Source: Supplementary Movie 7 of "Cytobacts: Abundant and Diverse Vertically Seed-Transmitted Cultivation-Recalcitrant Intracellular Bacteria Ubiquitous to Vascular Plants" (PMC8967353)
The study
The authors survey shoot tissues of about 100 genera of field plants by live bright-field microscopy, looking for bacteria associated with plant cells, alongside plating and DNA sequencing.

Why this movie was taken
It is one of a set of example plants in the survey. The text links Movie 7 to garden pea (Pisum sativum), petiole tissue. Tissue was surface-sterilised, cut by hand with a razor blade into thin sections (about 30-50 µm), rinsed and mounted in filtered sterile water or very dilute safranin; which was used here is not stated. Single bright-field view under a 100x oil objective (1000x in total), no fluorescent marker. Colours are those of the transmitted-light image. A clock is printed at top right, running from 00:00:00 to 00:00:20, apparently seconds. No scale bar is visible.

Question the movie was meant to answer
Are small particles visible in this fresh tissue, where are they relative to the cells, and do any of them move?

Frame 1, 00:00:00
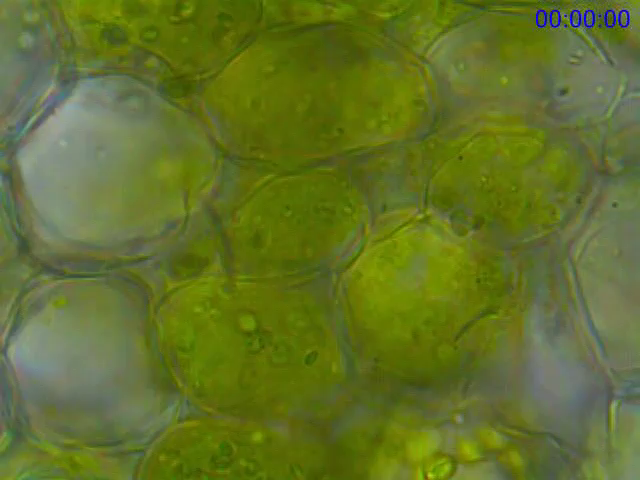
This is ground tissue of a petiole, probably pea: rounded, thin-walled parenchyma cells pressed together, with small corner regions between them that may be air or fluid spaces. In such cells a large vacuole normally presses a thin layer of cytoplasm against the wall, and this layer carries the chloroplasts, mitochondria and oil bodies, which streaming can move around. The survey asks whether bacteria are there too, and motion is one clue. Streaming would carry particles along shared tracks, Brownian motion would jiggle them in place, and a swimming bacterium would make directed runs of its own.

The cells are in unequal states. Several are filled with chlorophyll-coloured material, mostly diffuse rather than resolved into separate chloroplasts, so plastids may lie out of focus or may have broken and released their pigment. Others are nearly clear, probably because the razor opened them or because the focus passes through vacuole. Small dark or refractile grains and ring-like bodies lie over the pigmented cells, and a few isolated dots lie over paler cells toward the tissue's clearer side. Bacteria, mitochondria, oil droplets, starch and plastid debris could all look like this without a specific label. One focal plane cannot prove that they are inside the cells, and a single frame cannot show whether they move.

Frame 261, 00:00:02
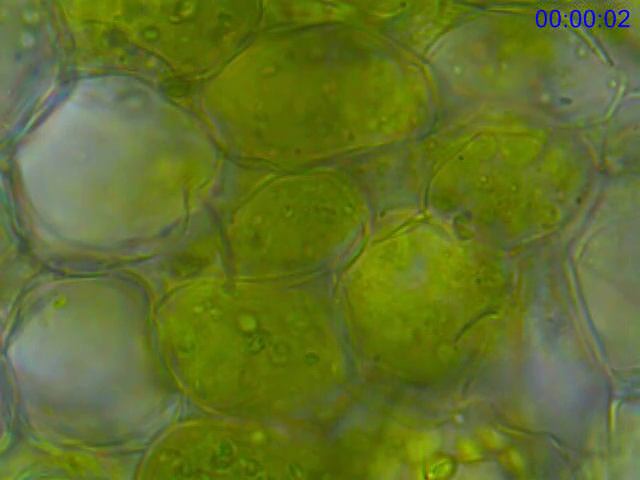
Small particles are loose in fluid while the cells stay put, and because the focus holds almost steady here, their turning is real. In the mostly clear cell near the clearer side of the tissue, a dark oblique grain lengthens into a short rod, swings to nearly level and ends about one body length away. It is probably an elongated body tumbling, and refractile rods near that cell's wall also change angle.

Pigmented cells hold loose bodies too. In the lower central one, a green lens-shaped body rounds up and then narrows again at a new angle while its neighbours stay fixed, so it is probably a loose disc, perhaps a small plastid. In the upper central one, small dark dots wander with no shared track among fixed plastid-like bodies. Where two other pigmented cells meet, a dark grain shifts partway round the rim of a ring-like body.

Turning with little net travel fits Brownian tumbling in thin fluid, either vacuolar sap or water in an opened cell. A weakly motile bacterium would also fit, but the lack of a shared track argues against streaming. A dot over the adjacent pale cell drifts and disappears, while a grain at a pigmented cell's edge holds its position. Movement shows which particles are free, not which are bacteria.

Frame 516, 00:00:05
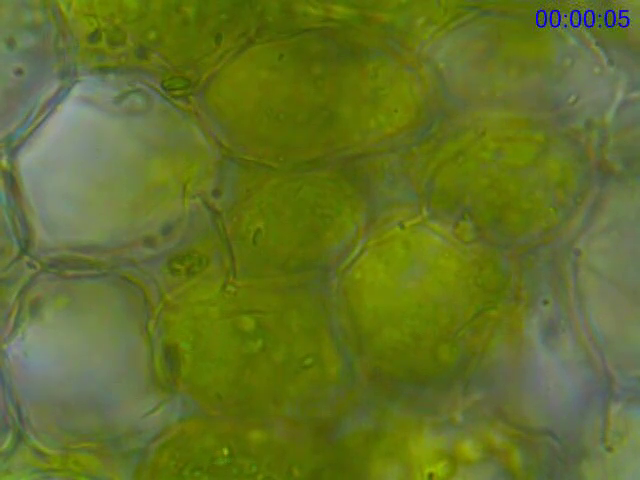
The living layer at the cell edges, rather than the cell interiors, now comes into view, because the focus has moved to another depth. Two lens-shaped green bodies sharpen where cells meet, and the one beside the large pale cell shows dark internal grains. They are probably intact chloroplasts, with grana or starch inside, so the diffuse green noted earlier need not mean that most plastids have burst. Neither travels along the wall, so streaming is not visible here.

Many particles appear or vanish with the focus, but some movement is real. Within the large pale cell, two tiny specks wander slowly in the lumen before fading, and two larger dark bodies near its lower wall draw to roughly half their earlier separation while the wall holds still. Short, unshared displacements like these fit Brownian drift in thin fluid, perhaps with slight flow. No particle makes a sustained directed run, so bacterial swimming is not shown, although non-swimming bacteria and loose organelles both remain possible.

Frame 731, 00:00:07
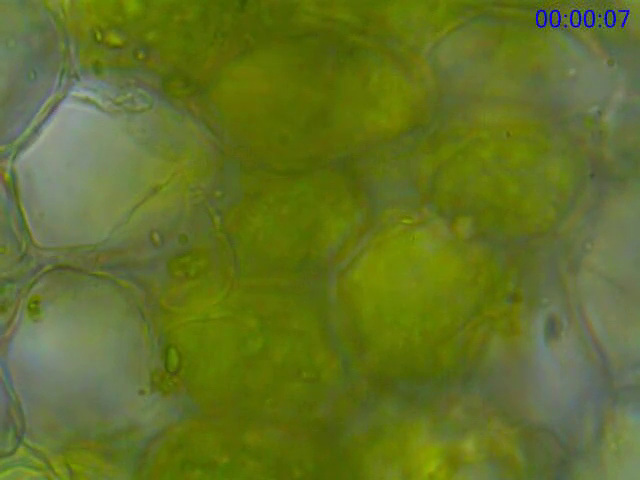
The chloroplasts in the peripheral cytoplasm stay put while more of them resolve, as the focus keeps moving through the section. A smooth oval one sharpens beside the wall of the lower pale cell, and a grainy one appears near that cell's opposite wall. Neither shifts along its wall, so streaming still is not seen here.

Of the paired bodies by the large pale cell, one resolves as a short refractile rod while the other stays rounded. They move apart by roughly a third, reversing their earlier approach. A reversal with no sustained run fits Brownian drift better than steady flow or swimming. Rod shape alone does not distinguish a bacterium from a mitochondrion or small plastid.

An oblique line, probably a wall edge or a torn wall, though a cytoplasmic strand is possible, now resolves between this pair and the clear lumen. My earlier placement of the pair inside the pale cell is therefore uncertain: they may lie in a neighbouring cell or beneath its wall.

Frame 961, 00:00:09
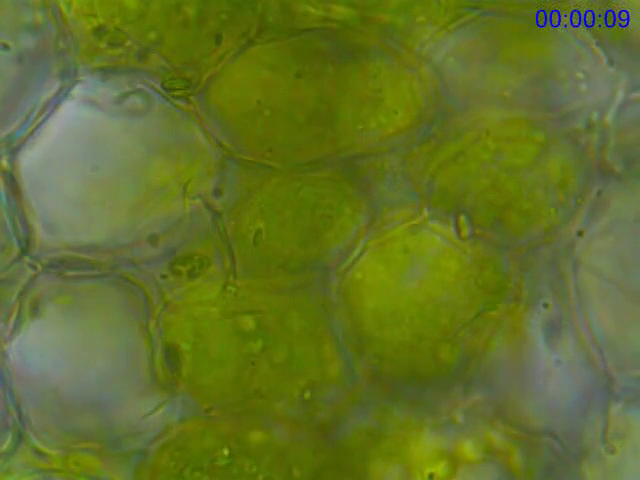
Most larger bodies are held in place while a few turn or wander. The focus leaves this plane, comes back through it and nears the plane seen at 5 s, where the chloroplasts and most contents of the pigmented cells lie where they did then. Plastids carried by streaming would probably have shifted, so these are probably anchored in cortical cytoplasm or stuck to a wall.

One of the paired bodies keeps its place, but the other now lies one to two body lengths from its 5 s position, toward the grainy chloroplast, so it is probably diffusing. Where two pigmented cells meet across the tissue, the ring-like body that looked rounded in this plane at 5 s is now a narrow upright capsule with a bright core. It is probably a loose disc or lens that has turned edge-on.

In the large pale cell's lumen, a dark speck seems to drift several of its own widths along the wall within about a second. That is faster than its neighbours and fits Brownian motion or slight flow, but the focus was moving and no sustained run is shown. The oblique line gives way to a wall with a ragged free end, favouring a cut wall over a cytoplasmic strand. Many dots appear over the pigmented cells, revealed by focus rather than newly arrived.

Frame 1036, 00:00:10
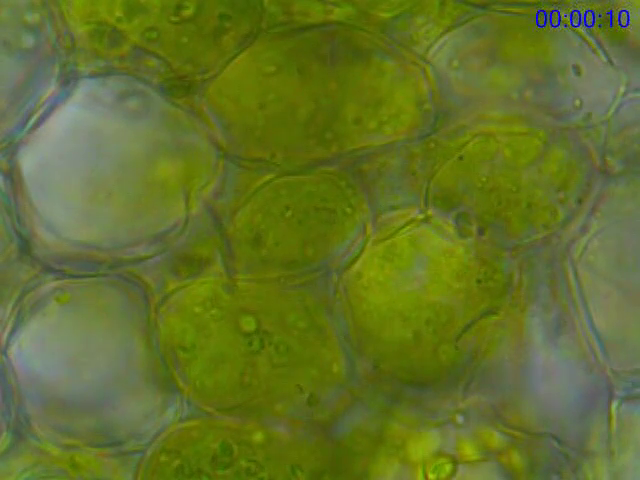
The pigmented cells show what ten seconds changes, because the focus is back near the plane of the first seconds. Most of their larger bodies lie where they did at 0 s, so streaming has not carried them. A few particles have moved. In the lower central cell the tumbling green lens is gone from its place, and a dark body of similar size lies about three body lengths away, near that cell's lower corner. It is probably the same body, though it was not followed continuously. Dots in the upper central cell and bodies in the small pale cell across the tissue have also rearranged, as diffusion of unattached particles would do.

The large pale cell's lower wall becomes a smooth curve that still ends in a small hook, consistent with a razor cut. The grainy chloroplast fades in place outside that curve, in the wedge between cells. My earlier placement of it in peripheral cytoplasm is therefore less secure: it could belong to a cell above or below, or have spilled into an intercellular space when cut.

Over the pale cell across the tissue, two short refractile bodies darken as focus changes. The upper one, rod-like, barely travels. No directed swimming is visible.

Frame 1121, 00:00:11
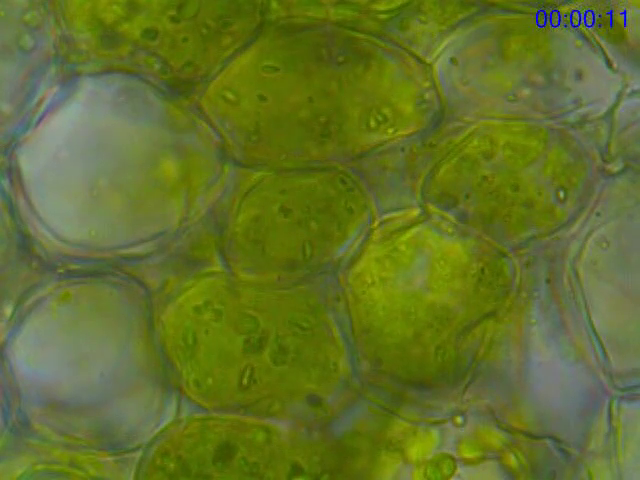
The pigmented cells are holding their organelles nearly still as a deeper layer of their contents comes into focus. Lens- or spindle-shaped bodies resolve in several of these cells, lying at varied angles, some with bright cores. They sharpen where they are and show no shared flow, so streaming remains unseen. The longer ones are not much shorter than the chloroplast in the yellow-green patch below, which favours small plastids, perhaps seen edge-on and containing starch, over typical bacteria. The smallest dots remain ambiguous.

The ring-like body where two pigmented cells meet fades as their shared wall sharpens, so it probably lies at a different depth from this stretch of wall. Over the pale cell across the tissue, the upper refractile body blurs almost in place and its partner disappears, without any run that would show swimming.

The large pale cell's lower wall now looks continuous, without the hook, so that hook is weaker evidence of a razor cut than I suggested.

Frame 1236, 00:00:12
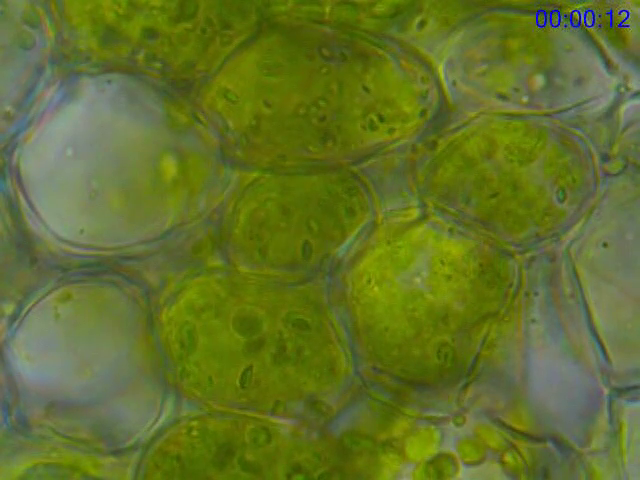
The pigmented cells keep their larger organelles in place while the focus reaches another depth of their contents. In the lower one, rounded green discs and narrow spindles sharpen side by side without shifting, which suggests chloroplasts seen face-on and edge-on. In the cell beside the pale ones, the spindle's bright core dims where it lies, as a refractile starch grain might when refocused. Streaming is still not visible.

Small dark grains and short rods now resolve in the uppermost pigmented cell, probably by focus rather than arrival; they could be mitochondria, small plastids or bacteria.

In the pale cell farthest across the tissue, a faint ring becomes a compact dark dot at the same spot. It is probably one particle seen at two focal levels, so some ring-like bodies I suggested were vesicles may simply be defocused grains. It is probably attached or diffusing slowly. In the pale cell above, a dark rod appears but makes no clear run, so swimming remains unproven.

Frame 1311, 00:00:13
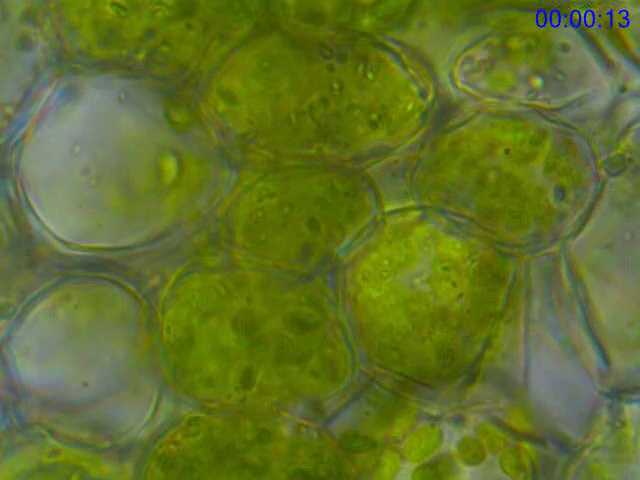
The pigmented cells keep their contents nearly stationary as the focus reaches another level. In the cell beside the pale ones, clear channels now separate lobed green patches, suggesting crowded chloroplasts or pigmented cytoplasm rather than evenly released pigment. The spindle blurs in place, while a nearby ring becomes a compact dark dot at the same spot, again fitting one grain seen at two focal levels. Streaming is not visible.

In a clearer cell at the tissue's lower edge, separate rounded chloroplasts with grainy interiors stay clustered; their intact outlines give a size reference. Pea chloroplasts are typically about 5 µm across, so the smallest dots, perhaps a fifth as wide, are roughly 1 µm, a range shared by bacteria and mitochondria.

In the large pale cell, a faint speck probably shifts a few of its own widths while the wall holds still, consistent with Brownian drift or slight flow. The dot in the pale cell across the tissue defocuses almost in place before it is lost. Neither shows directed swimming.

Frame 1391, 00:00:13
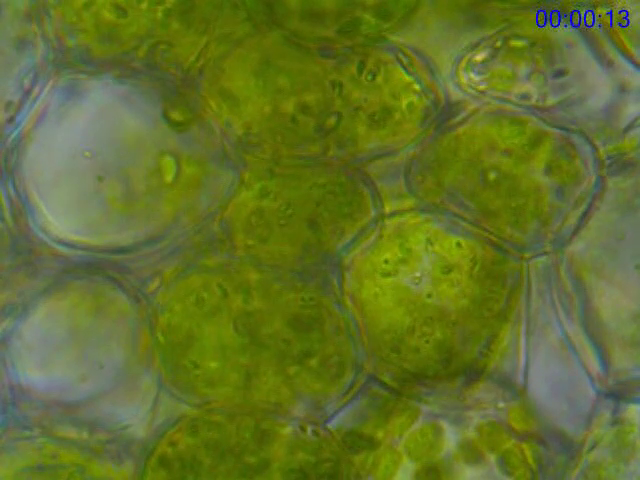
The pigmented cells again hold their contents in place while a new depth comes into focus, but fluid in the large pale cell may be moving slightly. Two tiny specks in its lumen appear to shift together, by one or two of their own widths in the same direction, while the chloroplast beside them stays still. Independent Brownian motion would rarely move both alike, so slight flow is more likely here, although changing focus makes tracking uncertain. Neither swims off alone.

In the cell beside the pale ones, the compact dark dot broadens into a faint ring and vanishes without travelling, strengthening the idea that some rings are defocused grains. In the small cell above it, a dark rod sharpens nearly in place, probably attached or held in cytoplasm. Short dark rods and dots also sharpen in the brightest pigmented cell. Many are much smaller than the chloroplasts, so mitochondria, small vesicles and non-swimming bacteria all remain possible. Streaming is not visible.

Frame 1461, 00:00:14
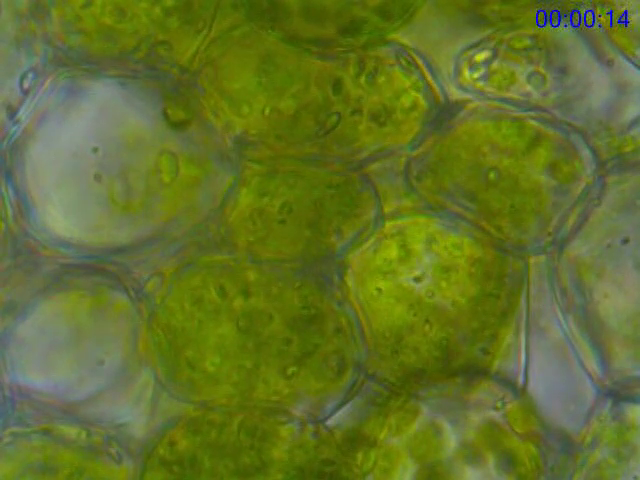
The two specks in the large pale cell now move differently, so they are probably diffusing independently in thin fluid. The upper one shifts by about one to two of its own widths toward the chloroplast side, while the lower barely travels and the chloroplast stays put. This weakens my earlier suggestion of slight shared flow, although the upper speck also turns from bright to dark as focus changes, which makes tracking it less certain.

In the small cell above the pigmented one, the dark rod blurs in place while a neighbouring ring sharpens. Its crisp outline is not much smaller than the adjacent chloroplast, so it is probably a real vesicle, droplet or pale plastid rather than a defocused grain.

In the pale cell across the tissue, a short dark rod with a smaller dot beside it appears within a fraction of a second, then barely moves. It could be a bacterium or an organelle, but shows no directed swimming. The pigmented cells' organelles still show no streaming.

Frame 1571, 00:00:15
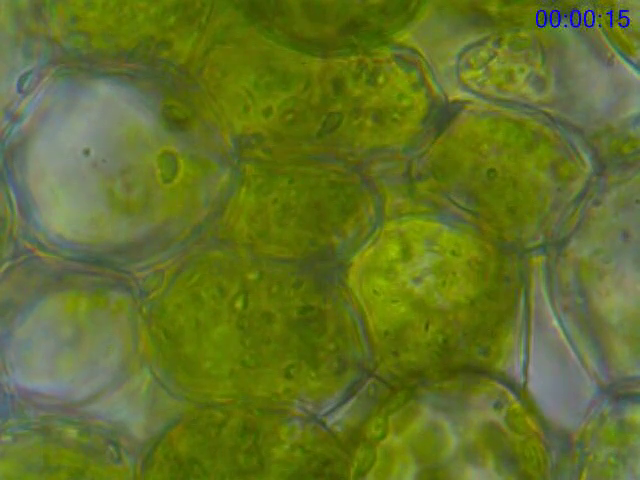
The two specks in the large pale cell keep wandering independently. The upper shifts about one of its own widths away from the chloroplast, reversing its last step. The lower, nearly still before, appears to move two or three widths toward it, so their gap roughly halves. It is fainter now, with another dot beside it, so its identity is less certain. If the chloroplast is about 5 µm long, these steps are roughly 1-2.5 µm in about a second, reasonable for Brownian motion of micron-sized particles in watery fluid. Neither makes a directed run.

In the clearer cell at the tissue's lower edge, lens-shaped chloroplasts sharpen against the wall around a paler interior. This fits cortical cytoplasm pressed outward by a vacuole, though it does not prove the cell is intact.

The bright-centred ring in the cell beside the pale ones becomes a dark dot in place, again probably through refocusing. The rod in the pale cell across the tissue blurs almost in place. Streaming remains unseen.

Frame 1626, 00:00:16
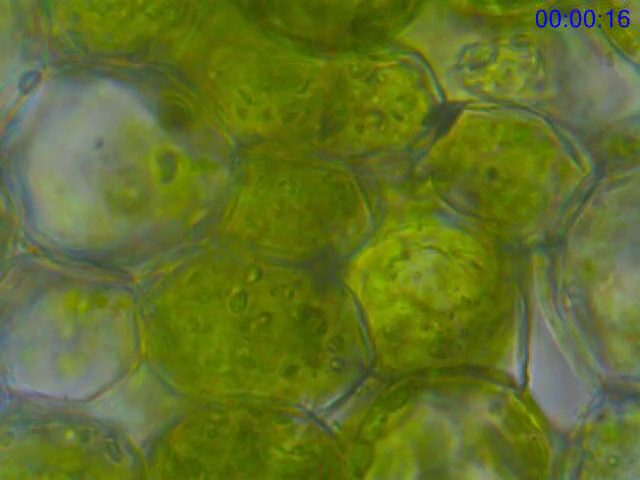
The upper speck in the large pale cell is still free in thin fluid. It moves gradually back toward the chloroplast by about two of its own widths while the chloroplast hardly shifts, reversing its last step. That is roughly 2 µm in a second if the chloroplast is about 5 µm long, within reach of Brownian motion, although slight flow is possible. The lower speck fades, so it no longer offers a comparison. A short, smooth drift like this does not establish swimming.

The pigmented cells' organelles stay put and show no streaming. In the large central cell, a teardrop-like body becomes a sharply outlined oval in place, probably a vesicle, droplet or pale plastid. The dark dot in the cell beside the pale ones blurs where it lies, again fitting one grain passing through focus.

Where three pigmented cells meet, the corner space stays dark while the long space beside the pale cell is clear. The dark one may hold trapped gas and the clear one fluid, or dense wall material may darken the corner.

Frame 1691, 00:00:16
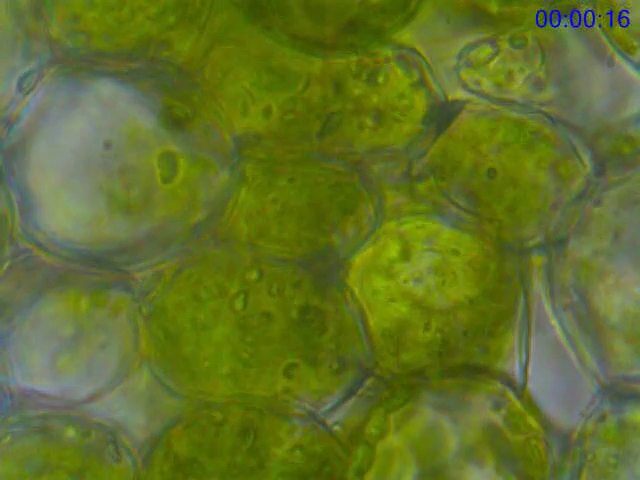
The upper speck in the large pale cell keeps wandering in thin fluid, drifting about one more of its own widths toward the chloroplast while the chloroplast stays put. The focus turns back during this interval and again nears the plane seen at 15 s, which makes a fairer comparison. The speck now lies about three of its own widths from its place then, roughly 3 µm if the chloroplast is about 5 µm long, while the chloroplast and the pigmented cells' contents have hardly moved. Brownian motion could do this to a micron-sized or smaller particle, although weak flow remains possible, and the drift is too slow to show swimming.

In the cell at the tissue's lower edge, rounded chloroplasts again lie against the wall as they did at 15 s, which strengthens the case for cortical cytoplasm around a paler, probably vacuolar interior. Across the tissue, the green clump in a clear area resolves into several oval bodies within a thin outline. They are probably plastids in a small cell or a shrunken protoplast.

In the brightest pigmented cell, a dark dot sharpens and fades without travelling. The dot in the cell beside the pale ones gains a pale centre in place, again through focus. Streaming remains unseen.

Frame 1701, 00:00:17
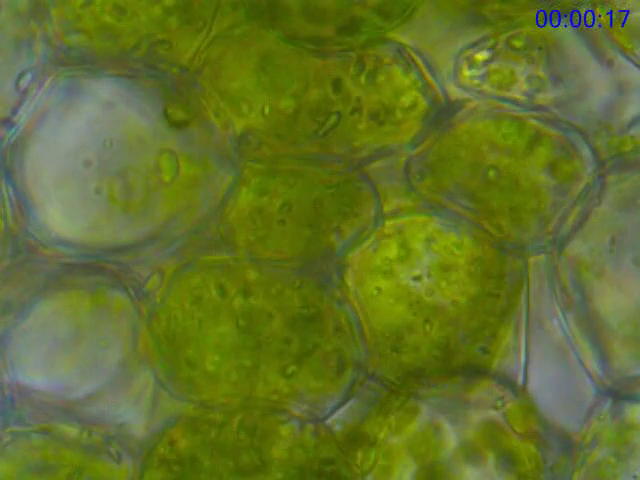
The loose particles in the large pale cell have had almost no time to travel, because only about a tenth of a second passes. The upper speck changes from a dark dot to a pale-centred ring at the same spot, beside a chloroplast that also holds still. At its recent pace it would have moved only a fraction of its width, so this neither supports nor weakens flow. The focus is retracing its path and is back near the plane seen at 14 s. Compared with that moment, the upper speck lies about two of its own widths away, while the chloroplast and the bodies in the pigmented cells have kept their places. Two fainter specks appear in the same lumen, probably through refocusing.

In the cell beside the pale ones, the grain gains a bright centre without travelling, while the wall becomes a smoother, more complete curve. The dark corner space narrows with depth, as a tapering intercellular space would, though its contents remain uncertain.

In the small cell or shrunken protoplast, a plastid-like body shows bright refractile material, possibly starch. Over the pale cell across the tissue, a dark dot becomes a short rod, through refocusing or slight turning, with no directed run.

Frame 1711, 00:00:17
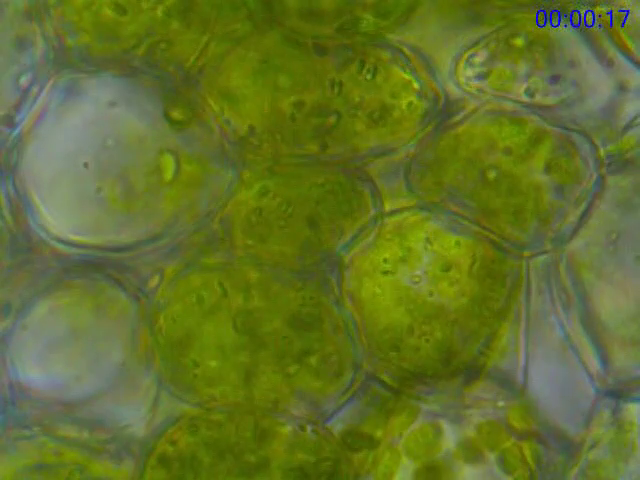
The focus crosses another depth in about a tenth of a second, too briefly for diffusion or slow flow to carry particles far, so most changes reveal optical properties rather than transport. In the large pale cell, the upper speck keeps its place beside the chloroplast while a neighbour sharpens into a dark dot where it lay. This says little about flow over so short a time. The plane is close to the one seen late in the thirteenth second, and the specks lie in a different arrangement from then while the chloroplast stays put, so they have wandered meanwhile.

In the large central pigmented cell, two dark bodies resolve into short parallel bars near their earlier positions. Each pair is probably the two edges of one refractile plastid or vesicle, though paired bacteria cannot be excluded. Bright material in the small cell or shrunken protoplast turns dark in place, fitting a refractile inclusion such as starch, but a crystal is also possible.

At the tissue's lower edge, rounded chloroplasts separate clearly, supporting intact plastids. The rod in the pale cell across the tissue becomes a pale-centred ring, shifting about its own width at most, so its rod shape is weak evidence for a bacterium.

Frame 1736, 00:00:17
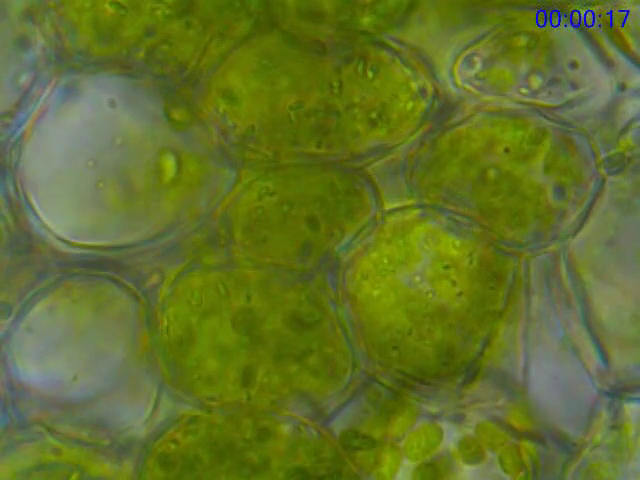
The cells keep their organelles in place while the focus reaches another level, and the loose specks in the large pale cell barely drift. Three turn from dark or faint to bright-centred and sit up to about one of their own widths nearer the chloroplast, while another near the upper wall holds still. Slow diffusion or weak local flow could do this, and refocusing can also mimic such small shifts, so swimming is not shown.

In the cell beside the pale ones, a dark grain sharpens where it lies as the bright-centred one fades. A larger, non-green rounded body also sharpens in the clear gap near the wall. It is probably a vesicle or other non-chloroplast organelle.

In the small cell or shrunken protoplast, the refractile material resolves into a ring-like body and bright granules beside several dark dots. This mix suggests vesicles, starch or crystals, though bacteria remain possible among the smallest dots. Streaming remains unseen.

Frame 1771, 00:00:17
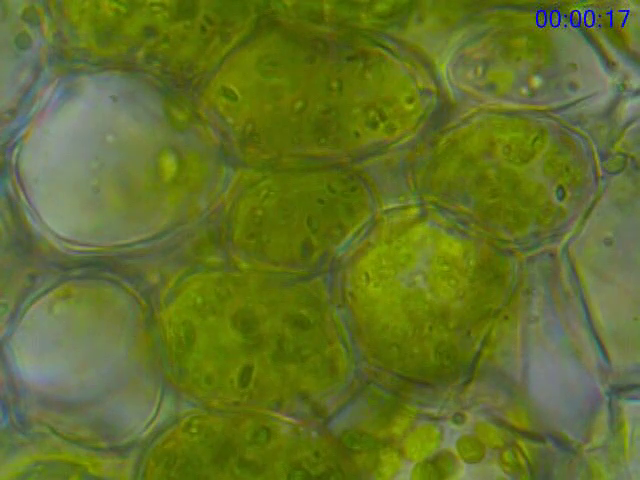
The pigmented cells still hold their organelles in place, and the cell beside the pale ones gives a clue to what one grain is. Its dark grain opens into a ring at the same spot as a rounded green body sharpens around it, with a spindle-shaped inclusion alongside. The green body is probably a chloroplast, so the grain may be starch or another plastid inclusion, although something lying above or below it could look the same.

The non-green body near that cell's wall condenses into a sharp, dark-edged oval with a bright core, without travelling. Its earlier blurred outline overstated its size; it is probably a compact vesicle, droplet or pale plastid, with a bacterium not excluded. Similar bright-cored ovals resolve in the central pigmented cells, favouring single refractile bodies over paired bacteria.

In the large pale cell, the upper speck appears to shift about its own width away from the chloroplast, consistent with diffusion. No streaming or swimming is visible.

